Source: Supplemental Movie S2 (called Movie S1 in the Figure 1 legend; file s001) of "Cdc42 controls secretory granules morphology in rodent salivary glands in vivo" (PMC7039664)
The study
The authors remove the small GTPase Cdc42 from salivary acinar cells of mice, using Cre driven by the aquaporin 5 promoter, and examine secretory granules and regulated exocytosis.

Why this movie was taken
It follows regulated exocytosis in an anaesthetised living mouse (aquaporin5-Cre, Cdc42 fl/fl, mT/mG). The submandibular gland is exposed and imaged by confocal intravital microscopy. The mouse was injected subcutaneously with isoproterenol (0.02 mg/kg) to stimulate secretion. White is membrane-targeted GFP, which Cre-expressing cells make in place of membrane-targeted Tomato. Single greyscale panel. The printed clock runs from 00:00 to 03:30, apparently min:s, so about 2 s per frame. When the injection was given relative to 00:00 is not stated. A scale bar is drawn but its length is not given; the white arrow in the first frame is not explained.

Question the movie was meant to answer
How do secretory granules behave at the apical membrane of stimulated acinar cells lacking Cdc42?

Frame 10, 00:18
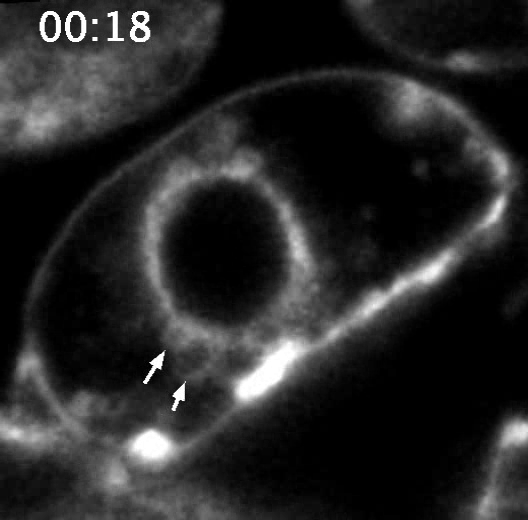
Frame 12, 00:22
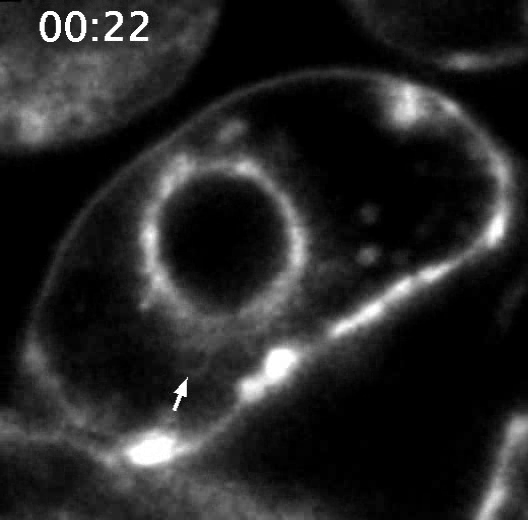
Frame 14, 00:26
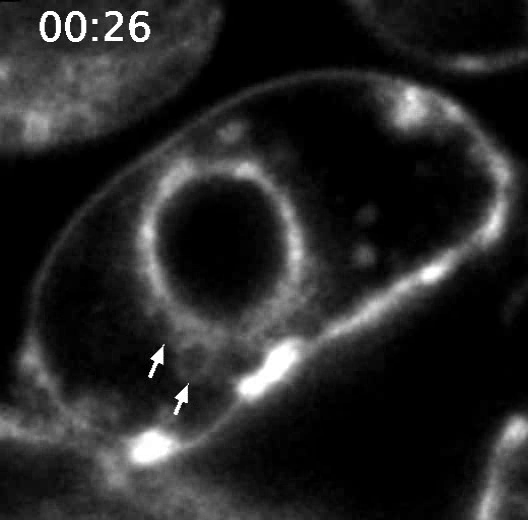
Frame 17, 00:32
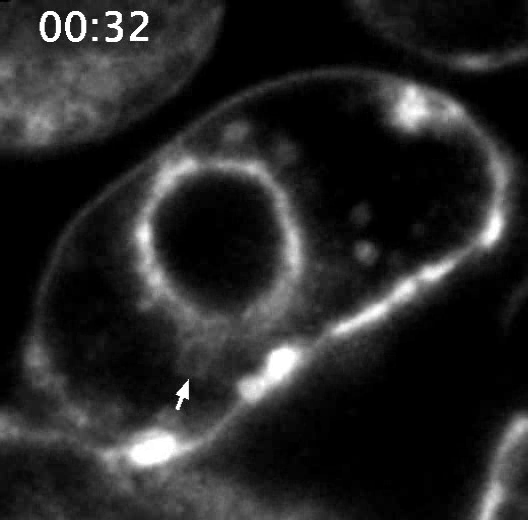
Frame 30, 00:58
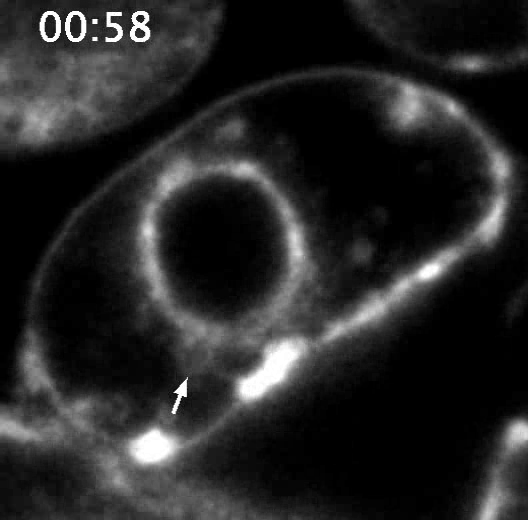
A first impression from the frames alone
Marked compartments open and shrink against the central ring; it may be an internal lumen rather than a nucleus. Seen: the marked compartments appear at the central membrane-GFP ring. The third stays in contact with it while its outer edge retreats toward it (02:00 to 02:42). No marked compartment is seen moving into a canaliculus. The ring is brighter than the thin outer plasma membrane. Known: a fused granule collapses toward the membrane it joined. Perturbing Cdc42 can produce intracellular lumens in other epithelial models. Inference: the notes' assumption that this is a nucleus deserves a direct test, because granules joining an internal apical-like lumen would show this geometry. Against it, the ring has constant size, a hazy ER- or Golgi-like halo, and is dimmer than the canaliculi. A nucleus with vesicles beside it therefore remains the simpler reading.

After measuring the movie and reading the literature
Granules shrink into a ring labelled apical membrane
In one living salivary gland cell lacking Cdc42, at least one secretory granule, probably two, shrinks against a large bright ring that looks like a nucleus but that the authors label as the cell's secretory (apical) membrane.

Salivary acinar cells normally release granules into thin branched canaliculi. In this one Cdc42-deficient cell the most obvious structure is a large bright ring resembling a nucleus. The first reader saw marked compartments open and shrink against it and asked whether it might be an internal lumen.

What cannot be tested comes first. There is no DNA, actin or luminal label in this cell, no second plane and no live control movie. The pixels alone cannot say what the ring is, whether it is closed, or whether loss of Cdc42 caused it.

The shrinkage itself is real. Of four marked sites, two retreat measurably and one of these clearly touches the ring wall. That right-side compartment lights up in place over frames 48-56 and its outer edge then retreats from about 120 to 103.5 px while its inner side stays joined. Ring radius neither trends nor predicts this edge, so simple defocus is unlikely. The canalicular-side compartment, with arrows masked, retreats from 139 to 112.5 px, but haze hides its contact. The earliest and top-left sites are too faint. A survey around the ring shows the rise and fall of the right-side event only at its own angle, although other vesicles come and go elsewhere and the sectors beside the canaliculus are unusable.

The apical identity of the ring rests mainly on the authors. Fig 1b boxes this ring, draws it as apical membrane and calls the compartment a fused secretory granule; its panels visually match movie frames 47 to 87. In support, the ring is about 2.6 times brighter than the outer membrane, GFP-lined vacuoles without DAPI occur in this genotype, and rendered knockout lumens are rounded and separate from nuclei in the one acinus shown. 

Some evidence points the other way. No other nucleus is identified in this plane. The Cdc42-deficient EM cell has a large nucleus and no obvious vacuole. The granule, about 1.7 um wide on an inferred scale, is much larger than the knockout mean in EM. These lower confidence in the apical reading to about 0.88 but do not favour a nucleus, because the authors' label and attached retreat remain.

Later work on this knockout reports defective lumen formation and says granule fusion persists with delayed integration. The passages read do not mention a sealed lumen; the authors' earlier Cdc42 paper could not be read.

This is therefore mainly a recovery of Fig 1b. New is only a probable second event at the same ring, and an open question about enclosure, at about 0.25.

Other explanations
(1) Nucleus with separate vesicles beside it, about 0.1. For: nucleus-like size, haze, no other nucleus in plane, and a large nucleus in the Cdc42- EM cell. Against: authors' label, ring brightness, DAPI-negative GFP-lined vacuoles, attached one-sided retreat. 
(2) Vesicle leaving the focal plane, about 0.05 for the right-side event, about 0.25 for the canalicular-side one. For: frame jitter is visible and vesicles elsewhere come and go. Against: ring radius neither trends nor predicts the edge. 
(3) Budding from the ring, about 0.03: the faint full-sized profile comes first and shrinkage follows. 
(4) Large endocytic vacuole rather than a lumen, about 0.15, a variant of the favoured view: the text speaks of large vacuoles, the legend of apical membrane. The movie cannot separate them.

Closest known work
Nearest, opened: PMC7039664 (source). Same cell, same right-side event, ring labelled apical membrane. Left as new: only the canalicular-side retreat at the same ring and the unanswered enclosure question. 
PMC13661217 (opened by passages): granule fusion still occurs in this knockout with delayed integration into apical membrane (its refs 19, 20) and lumen formation is defective; the passages read do not mention a sealed internal lumen. 
PMC12478388 (opened by passages): acinar Cdc42 deletion disrupts apical membrane and lumen morphogenesis, vesicles gather near the lumen; no live granule fusion in passages read. 
Not opened, abstract only: PMC6023832 (pancreatic endocytic vacuoles fuse with plasma membrane); PMC4295169 (intestinal Rab11a loss). 
Source ref 11 was not found; PMC3324599 and PMC3158187 unavailable.

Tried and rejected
Circle fitting jumped between ring wall and granule rim. Edge detection before frame 57 was unreliable. The thresholded area (1840 px at frame 63, 1022 at frame 87) includes ring halo, was already 924 before the granule appeared, and rises to 1139 at frame 90, so it is not used as granule size. The first kymograph of the second compartment was contaminated by arrows and was replaced by the masked measure. Automated rendering segmentation failed. Interior darkness was rejected as a nucleus test: cytoplasm is equally dark. Constant ring size was rejected as evidence against fusion.

